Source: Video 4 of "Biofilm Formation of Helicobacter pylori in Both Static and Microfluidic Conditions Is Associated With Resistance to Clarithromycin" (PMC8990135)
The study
The authors compare biofilm formation by clinical H. pylori strains with different antibiotic resistance profiles. Three of the strongest and three of the weakest producers in a static crystal violet test were then grown under flow in Bioflux 1000 microfluidic plates.

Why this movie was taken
It belongs to Supplementary Videos 2-4, cited where the authors set up the flow method and choose the incubation length (24, 48 or 72 h were tried). Medium (BHI broth with 2% fetal calf serum) carrying bacteria, loaded at 10^8 CFU/mL, runs constantly through a microcapillary at 37°C in microaerophilic conditions; the chosen flow was 0.1 dyne/cm2. It is a single greyscale view, apparently transmitted light, with no visible fluorescent marker. The frames shown have no clock, label or scale bar. Unsure: which strain this is, the flow rate used in this run, the flow direction in the image, the total duration and the frame interval.

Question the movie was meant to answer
How does bacterial material in the microcapillary change over time under constant flow, and does it stay in place?

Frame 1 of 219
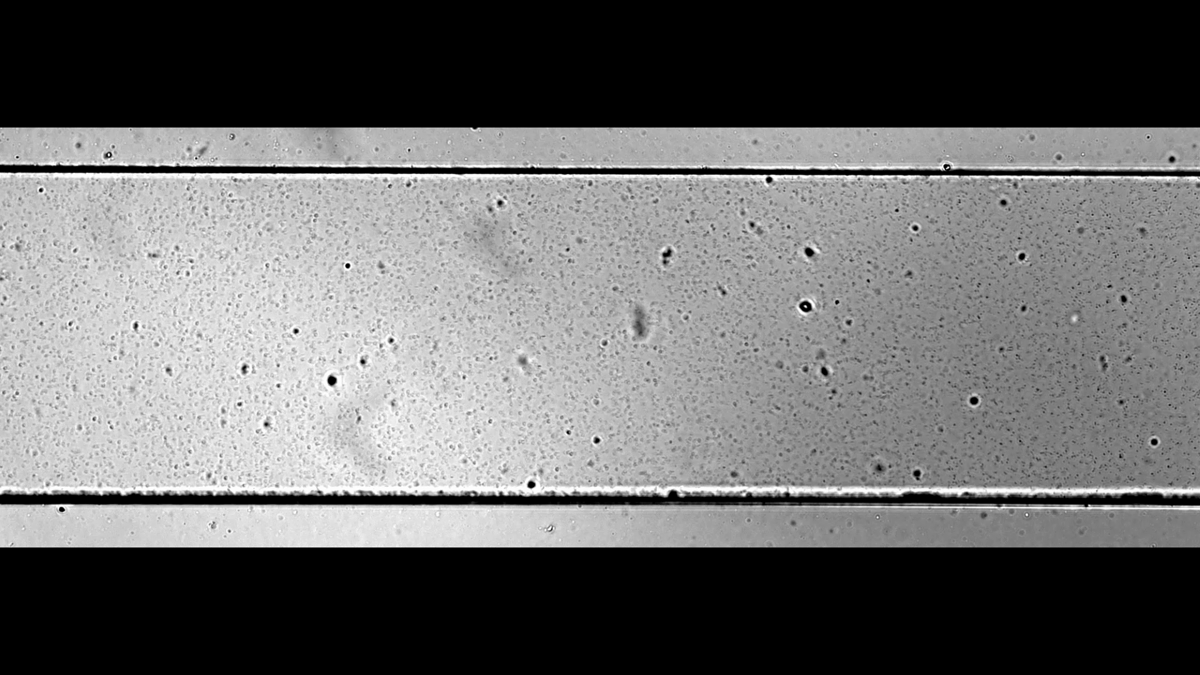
*Helicobacter pylori* is a curved, flagellated, microaerophilic bacterium of the stomach, and here it meets a bare microcapillary floor under flowing, serum-supplemented broth. In other work, its biofilms begin when swimming or drifting cells touch a surface and hold on through outer-membrane proteins and appendages. The attached cells then divide, recruit neighbours and bind together in a matrix of protein, polysaccharide, extracellular DNA and membrane vesicles. Flow brings nutrients and, in this set-up, fresh bacteria, but it also drags on anything weakly held. The movie therefore tests whether attachment, growth and cohesion outpace removal by shear.

At the start the population is dispersed and no biofilm has formed: small specks, some comma-shaped or rounded, lie scattered fairly evenly between the two channel walls, with open floor between them. They are probably single bacteria or pairs, lying on or near the surface, though one still frame cannot separate attached cells from drifting ones. The sparse, larger dark bodies may be small aggregates carried in with the inoculum, or medium particles; similar specks outside the channel show that some are simply debris. No continuous mat or streamer spans the lumen, so this dispersed layer is the baseline for judging later accumulation and loss.

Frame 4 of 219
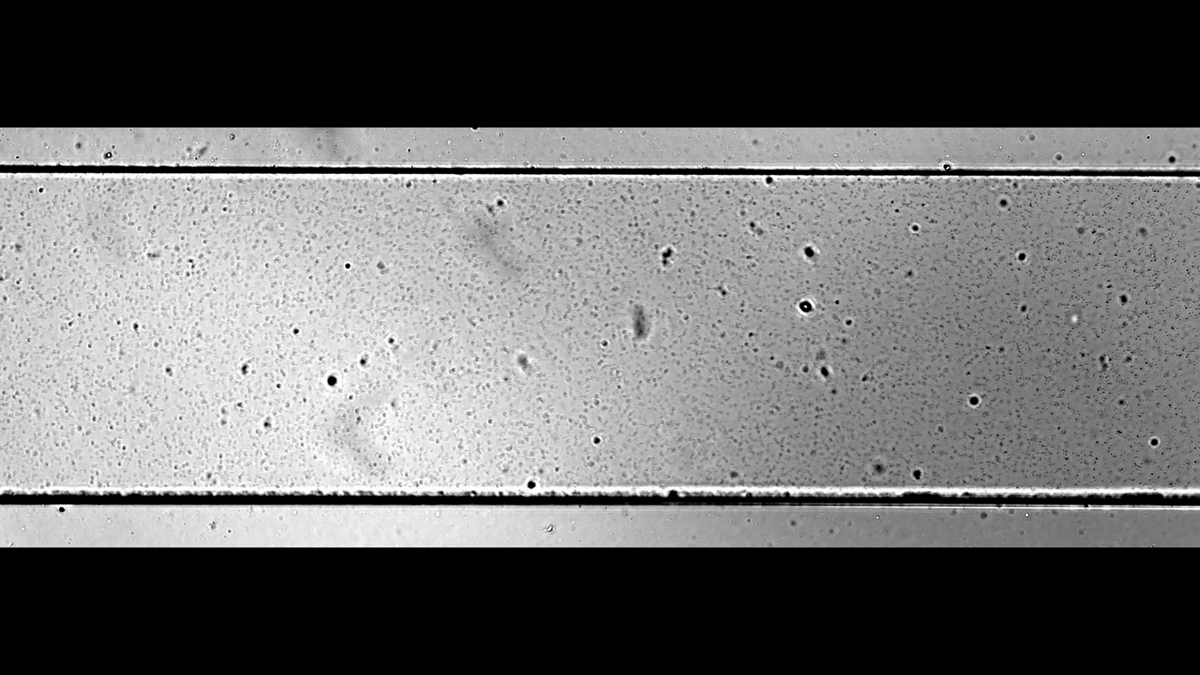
The small *H. pylori* cells are still exchanging with the flow rather than settling into a fixed layer. Across the close-up region, most of the fine specks form a different pattern from before: only about four in ten keep a position, and some of those are probably permanent deposits. The larger dark bodies keep their positions and their spacing to each other. Flow, swimming or Brownian jostling could each reshuffle the specks, and with an unknown frame interval these frames cannot separate them. Cells touching the floor at this stage are probably held by weak, reversible contacts, if they are held at all.

The stationary large bodies are evidently not drifting in the stream, so they are stuck to a channel surface, though they could be debris rather than bacterial aggregates. A few intermediate-sized particles have vanished and others have appeared, consistent with passing clumps. The number of specks is almost unchanged, and neither clusters nor a mat have formed, so there is no clear net accumulation yet.

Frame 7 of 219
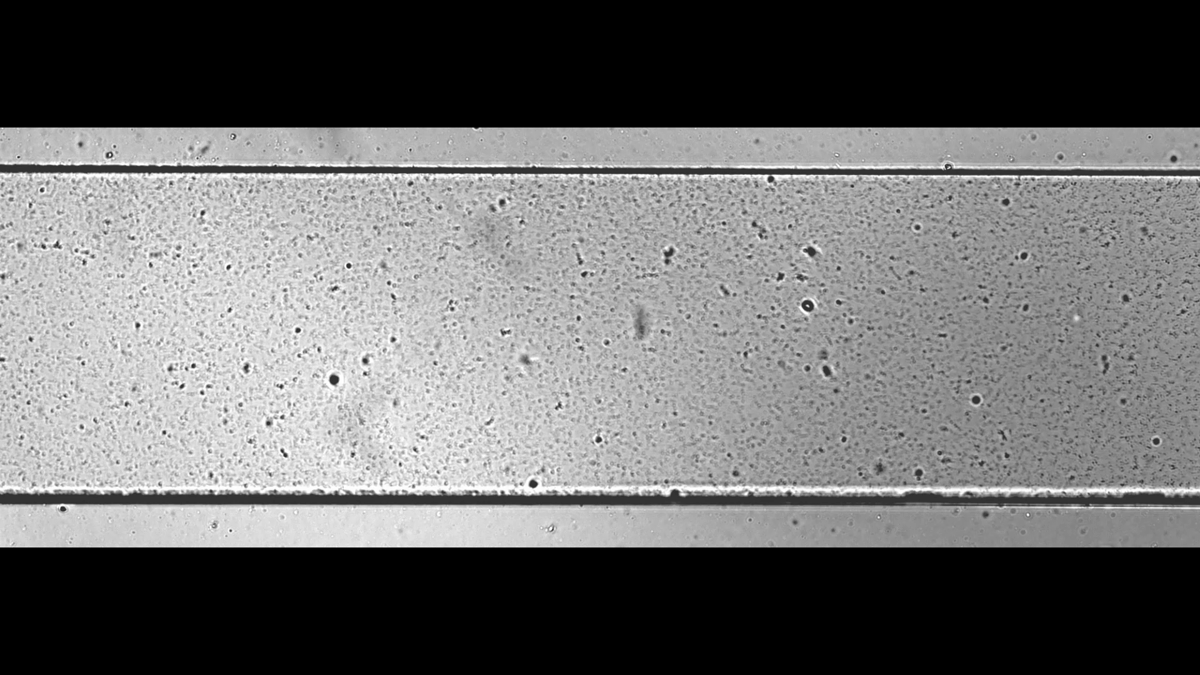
The *H. pylori* population is beginning to show small multicellular clumps among its single cells, the first hint of cohesion in this movie. In the close-up, several irregular or elongated dark bodies, a few cells across, now lie where frame 4 had only fine specks, and similar ones have appeared elsewhere along the channel. A small particle also now sits just beside one of the stationary large bodies, well away from the walls. Either cells are sticking to one another on the surface, or the flow is delivering aggregates already formed upstream. Growth from single cells by division alone seems less likely, because the clumps appear abruptly at new sites, though the unknown frame interval leaves it open.

The large bodies again hold their places, so their attachment resists this flow, while the fine specks keep rearranging. The specks look coarser, but the image is slightly softer, so that is weak evidence of growth. Whether the new clumps are anchored depends on their staying put, and no continuous mat exists yet.

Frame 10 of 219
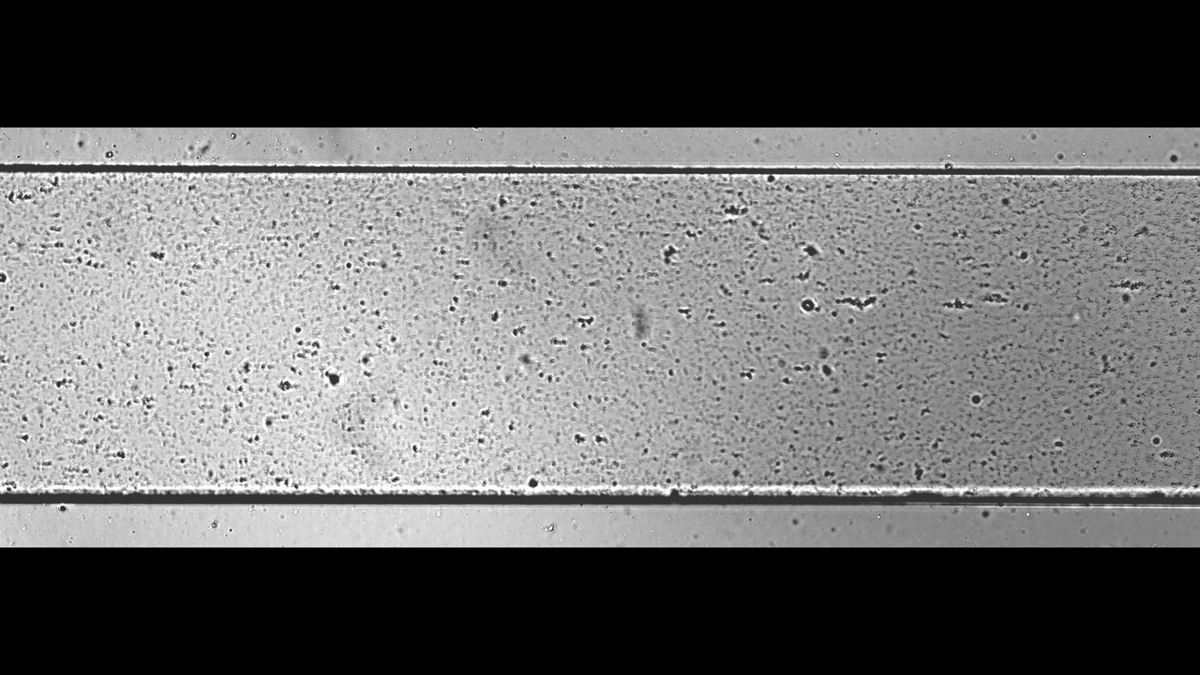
*H. pylori* is now aggregating across the whole channel, and some of the material is holding against the flow. About a third of the small clumps present at frame 7 keep their positions, so they are probably anchored, while the rest have gone and many new ones have appeared. Attachment is therefore still partly reversible.

The new aggregates are mostly short rows or ragged clusters of cells stretched along the channel axis, and the longest lie in mid-channel. Some form close to stationary bodies: one row lies in line with the large ringed body, a short gap away from it, and a shorter one forms beside the lower of the paired dark bodies, on the opposite side. Such bodies probably act as nuclei or slow the flow near them: passing cells collide, stick through surface adhesins or early matrix, and shear aligns the growing clump lengthwise. Pre-formed aggregates arriving from upstream remain possible, and division may contribute.

Fine specks still fill the space between clumps, and no mat has formed, so this is early, patchy accumulation.

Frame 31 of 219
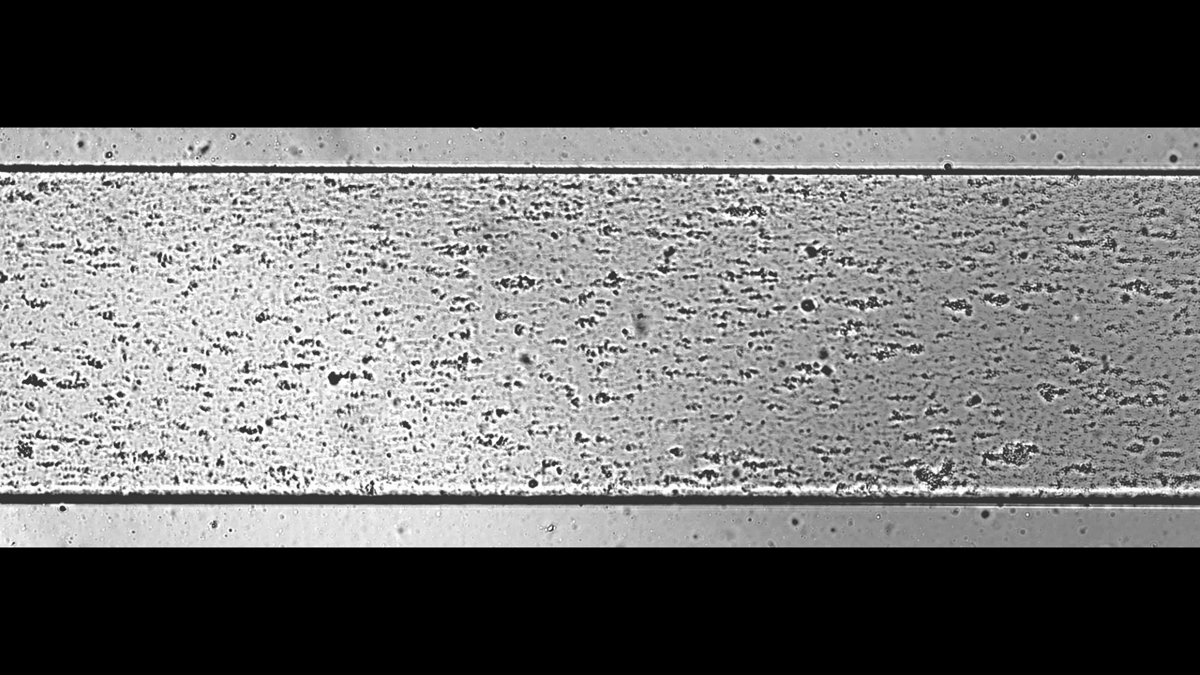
*H. pylori* has shifted from reversible contact to net retention: clusters anchored in the capillary now persist and enlarge under flow. More than half of the small clumps present at frame 10 keep their positions while cells join them, becoming rows along the channel axis. One large stationary body gains an attached row that lengthens on one side only, but the paired dark bodies gather theirs on the opposite side. Cells therefore collect either in front of an obstacle, where they collide with it, or in the slack behind it, and the rows alone do not reveal the flow direction.

Accumulation is uneven. Material spreads over the floor quickly at first, with dark material roughly tripling its cover between frames 4 and 19, then more slowly from about frame 21 to 27, when many single specks also hold still, so part of the fine layer is now attached. By frame 31, large granular aggregates have appeared abruptly near one wall and elsewhere. Their sudden arrival favours capture of clumps formed upstream over local division, though division and matrix may help enlarge and hold the older clusters. Open floor remains between the rows, so the biofilm is still patchy.

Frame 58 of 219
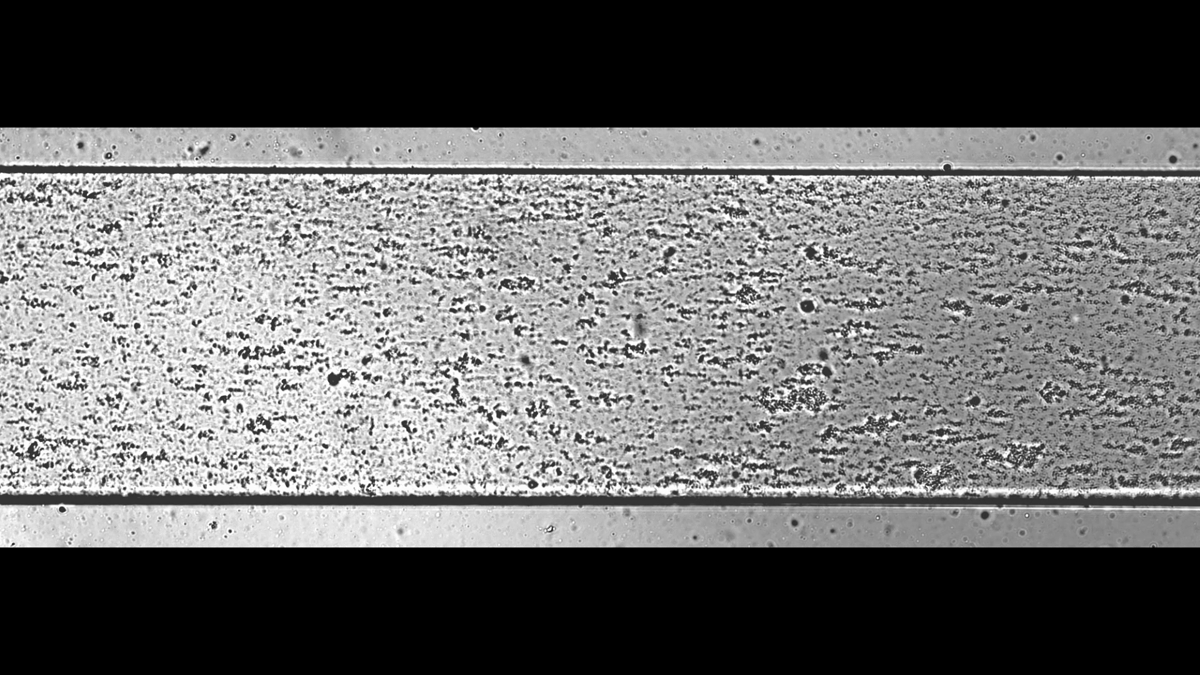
The anchored *H. pylori* clusters first hold nearly steady, then part of the population reorganises in two steps as larger, cohesive aggregates arrive. Through frame 53 most rows keep their positions and total cover rises only slowly, so capture barely exceeds loss. By frame 55 a rounded granular aggregate lies over the paired dark bodies and another has appeared toward the opposite end of the view. By frame 58 both have left those places. A broad aggregate now occupies sparser floor below the paired bodies, next to rows that were already there; it could be the first aggregate relocated or another arrival. Several older rows are now thicker and more ragged, and some spread across the channel axis instead of only along it. Cell-to-cell adhesion and perhaps matrix probably now link neighbouring rows.

The abrupt change favours a pulse of upstream clumps, or a disturbance in flow, over steady division. Attachment is not permanent: a dark cluster near one end of the view, fixed through frame 53, has slid and turned by frame 55 and is gone by frame 58, and the row trailing the large stationary body has become ragged rather than growing further. The large aggregate near the wall persists, and most rows are unchanged, so the biofilm is still patchy.

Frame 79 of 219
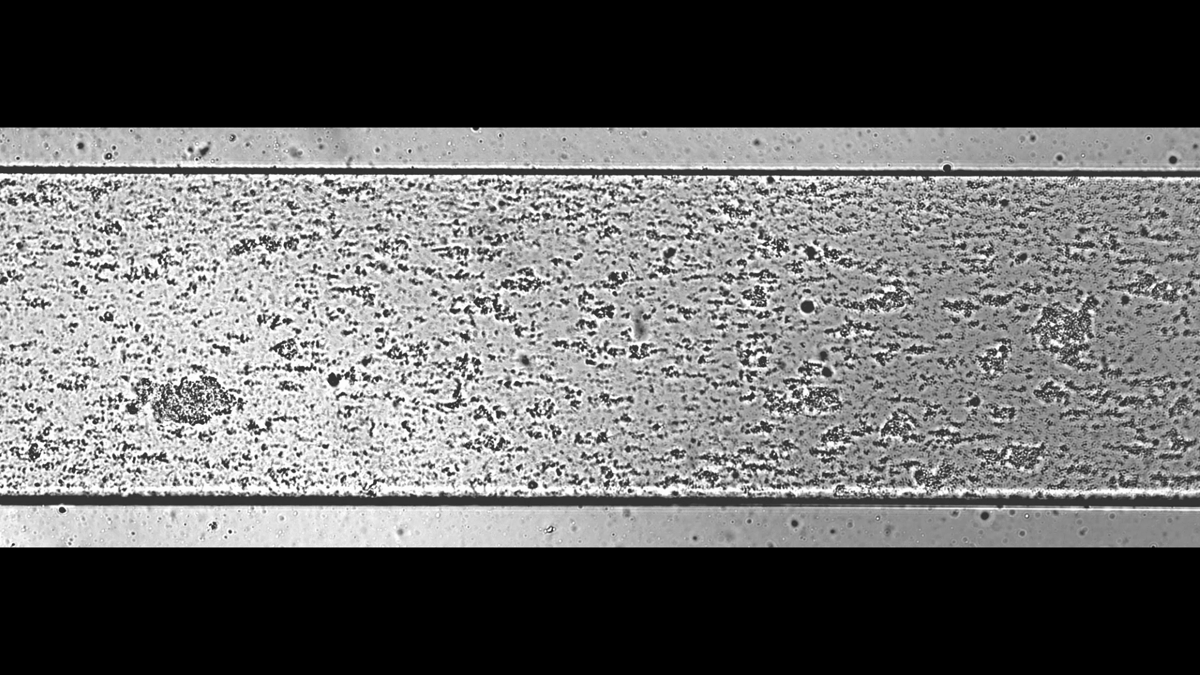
*H. pylori* now holds aggregates far larger than its rows, and these are probably captured whole rather than grown in place. By frame 79 a dense oval mass, packed with many cells, occupies floor that held only specks and small clusters one image earlier. A second broad aggregate, toward the far end of the view, had a smaller forerunner there at frame 72, so it was enlarged by further capture or replaced by a bigger clump. Division could hardly build the oval mass unless the recording skips a long time. Upstream biofilm sloughing is a likely source.

Existing clusters also deform. One long row draws in from one end and creeps the other way until it is a compact clump by frame 65, then stays nearly still. A newer cluster moves similarly before settling. Both shift toward the same end of the channel, which is better evidence than the rows for that end being downstream. Cells therefore cohere while their grip on the floor yields, then re-forms. Most other rows persist, with open floor between them.

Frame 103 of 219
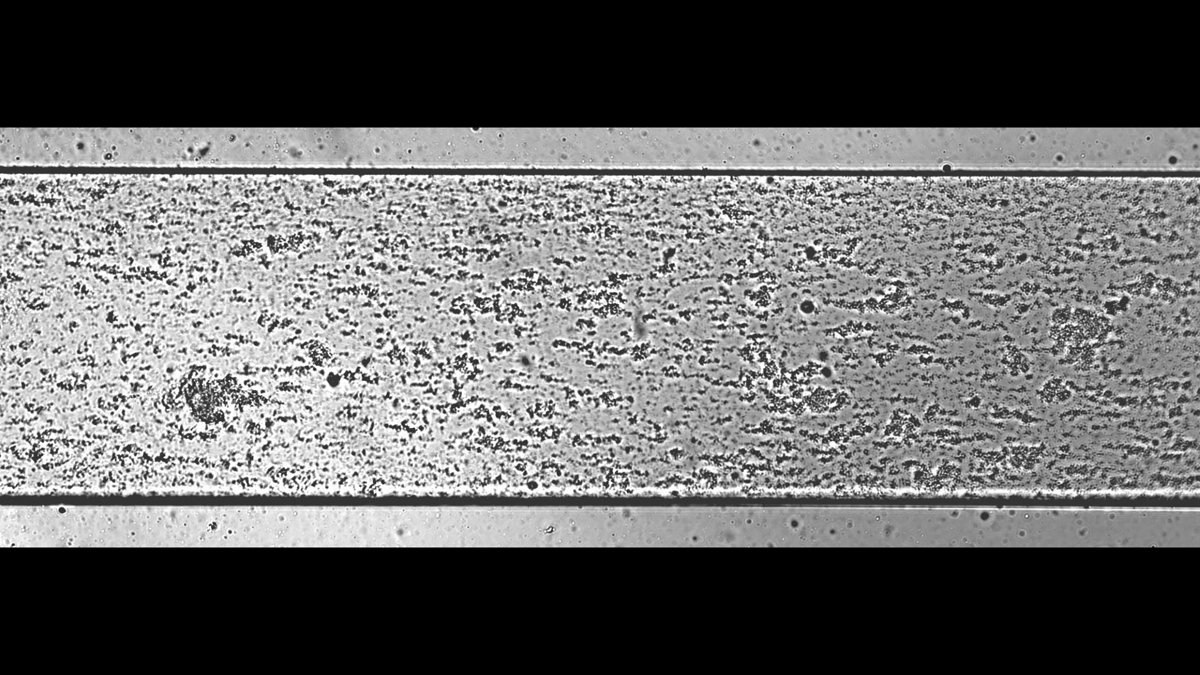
The captured *H. pylori* aggregates behave like soft, cohesive bodies: they stretch, tear and creep under flow without being washed away. The oval mass nearly keeps its place through frame 99, but a cleft opens along its downstream side and a strip of cells extends into a tapering tail. By frame 103 its upstream edge and satellite clumps have drawn in and its core is smaller and denser, displaced downstream. The large aggregate farther along has also shifted that way, more gradually, and a small cluster near a stationary dark body, still compact at frame 94, has loosened and slid by frame 97.

Drag probably breaks some floor contacts while cell-to-cell bonds, perhaps with matrix, hold the mass together. The late yielding of neighbouring masses, one after another, could reflect a rise in flow or a gradual weakening of their contacts, though active rearrangement cannot be excluded.

Meanwhile, the aggregate below the paired dark bodies broadens on its upstream side by frame 91, consistent with further capture. Most small rows persist and some mid-channel ones thicken, so retention still roughly matches loss, with open floor between clusters.

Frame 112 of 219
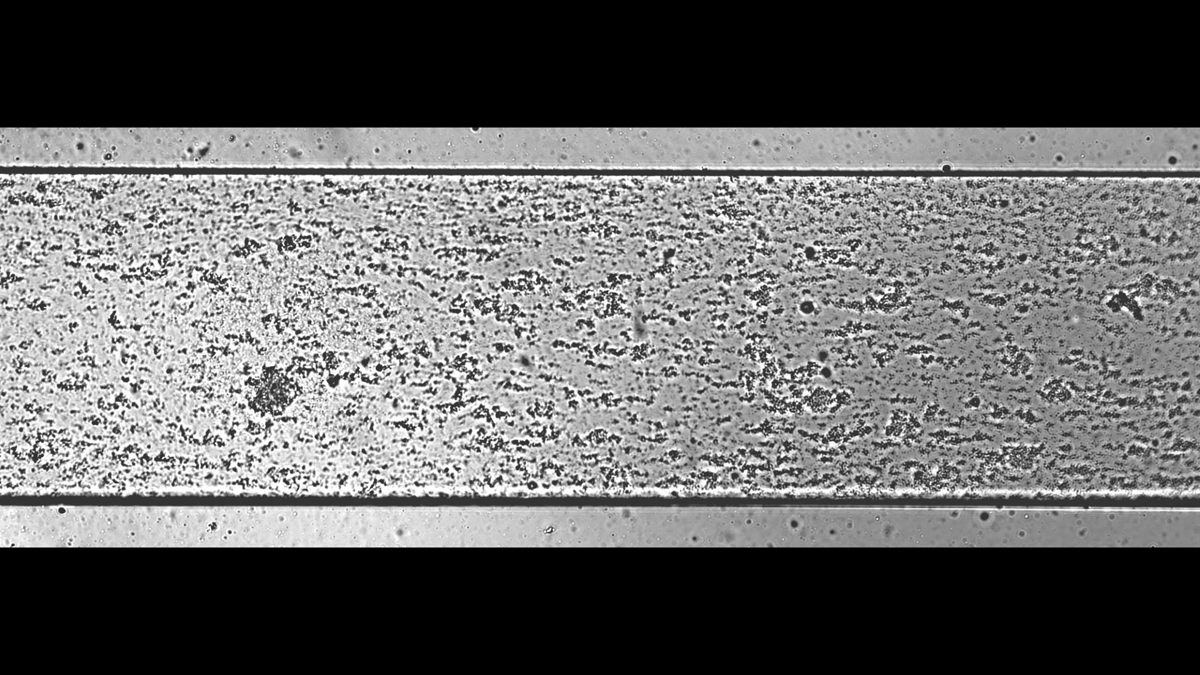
Drag is now winning against some of the large *H. pylori* aggregates: their grip on the floor yields, even where cell-to-cell bonds hold. The oval mass creeps downstream through frame 109, then advances farther by frame 112. Its tail is lost or drawn in as it becomes a compact, rounded clump, and a small row in its path disappears, probably gathered up or covered. Rolling or sliding would fit, but individual cells cannot be followed.

The large aggregate farther downstream shifts and narrows by frame 106 and is gone by frame 109, so the earlier description of these bodies as creeping without washing away no longer holds for it. The neighbouring dark body is larger by frame 112, perhaps from captured fragments.

Two smaller clusters near the oval mass also contract downstream by frame 112, as fine granular material appears around it; this could be newly settled cells or debris, or an out-of-focus clump passing overhead. Most rows elsewhere persist, so the loss is selective rather than channel-wide.

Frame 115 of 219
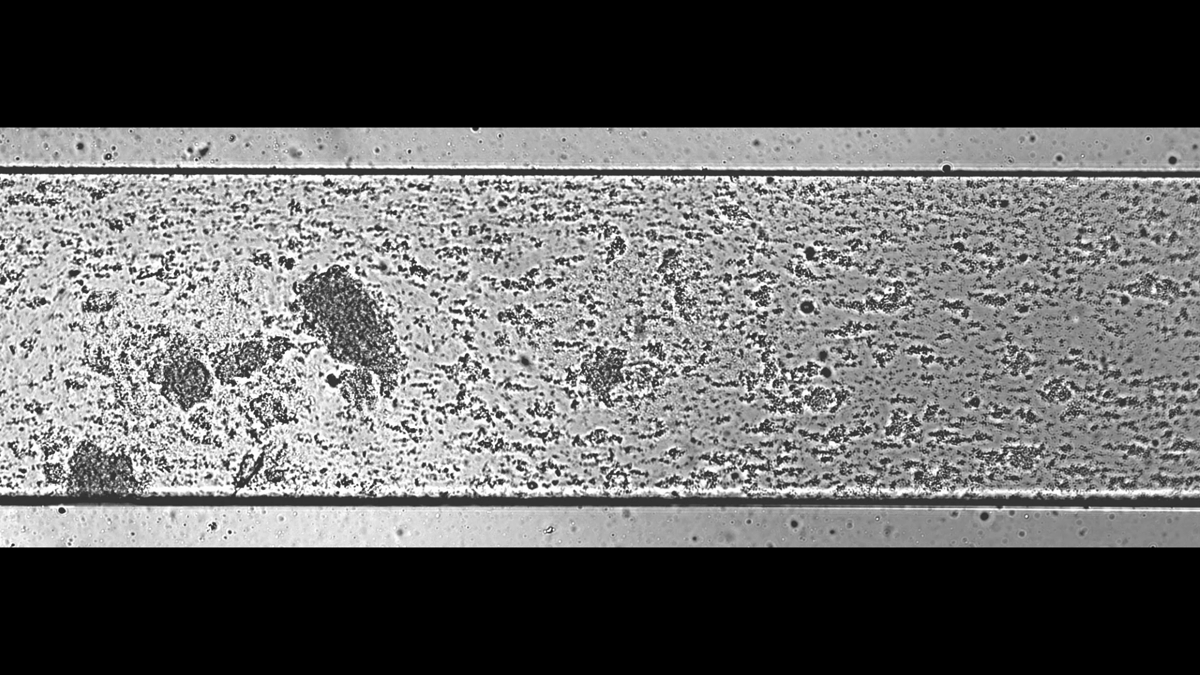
A new wave of large *H. pylori* aggregates has lodged in the upstream part of the view, the biggest capture so far. By frame 115 a dense, tightly packed slab many times the size of a row lies just beyond the small dark body, with rounded masses upstream of it and another against the wall. Material this compact, arriving between two successive images, was probably shed from biofilm upstream and caught here; local division could explain it only across a long recording gap.

Arrival also strips the floor. The compact clump left from the oval mass is no longer in its place, several nearby rows are gone, and bare patches now adjoin the new masses, so they probably scraped off or gathered up attached cells. A similar clump now in mid-channel could be the old mass relocated, or a newcomer.

The small dark body holds, with a granular cluster now on its downstream side. The enlarged body far downstream sheds the clump it had gathered, leaving only its small anchored core. Most rows in the downstream half persist, so turnover is local.

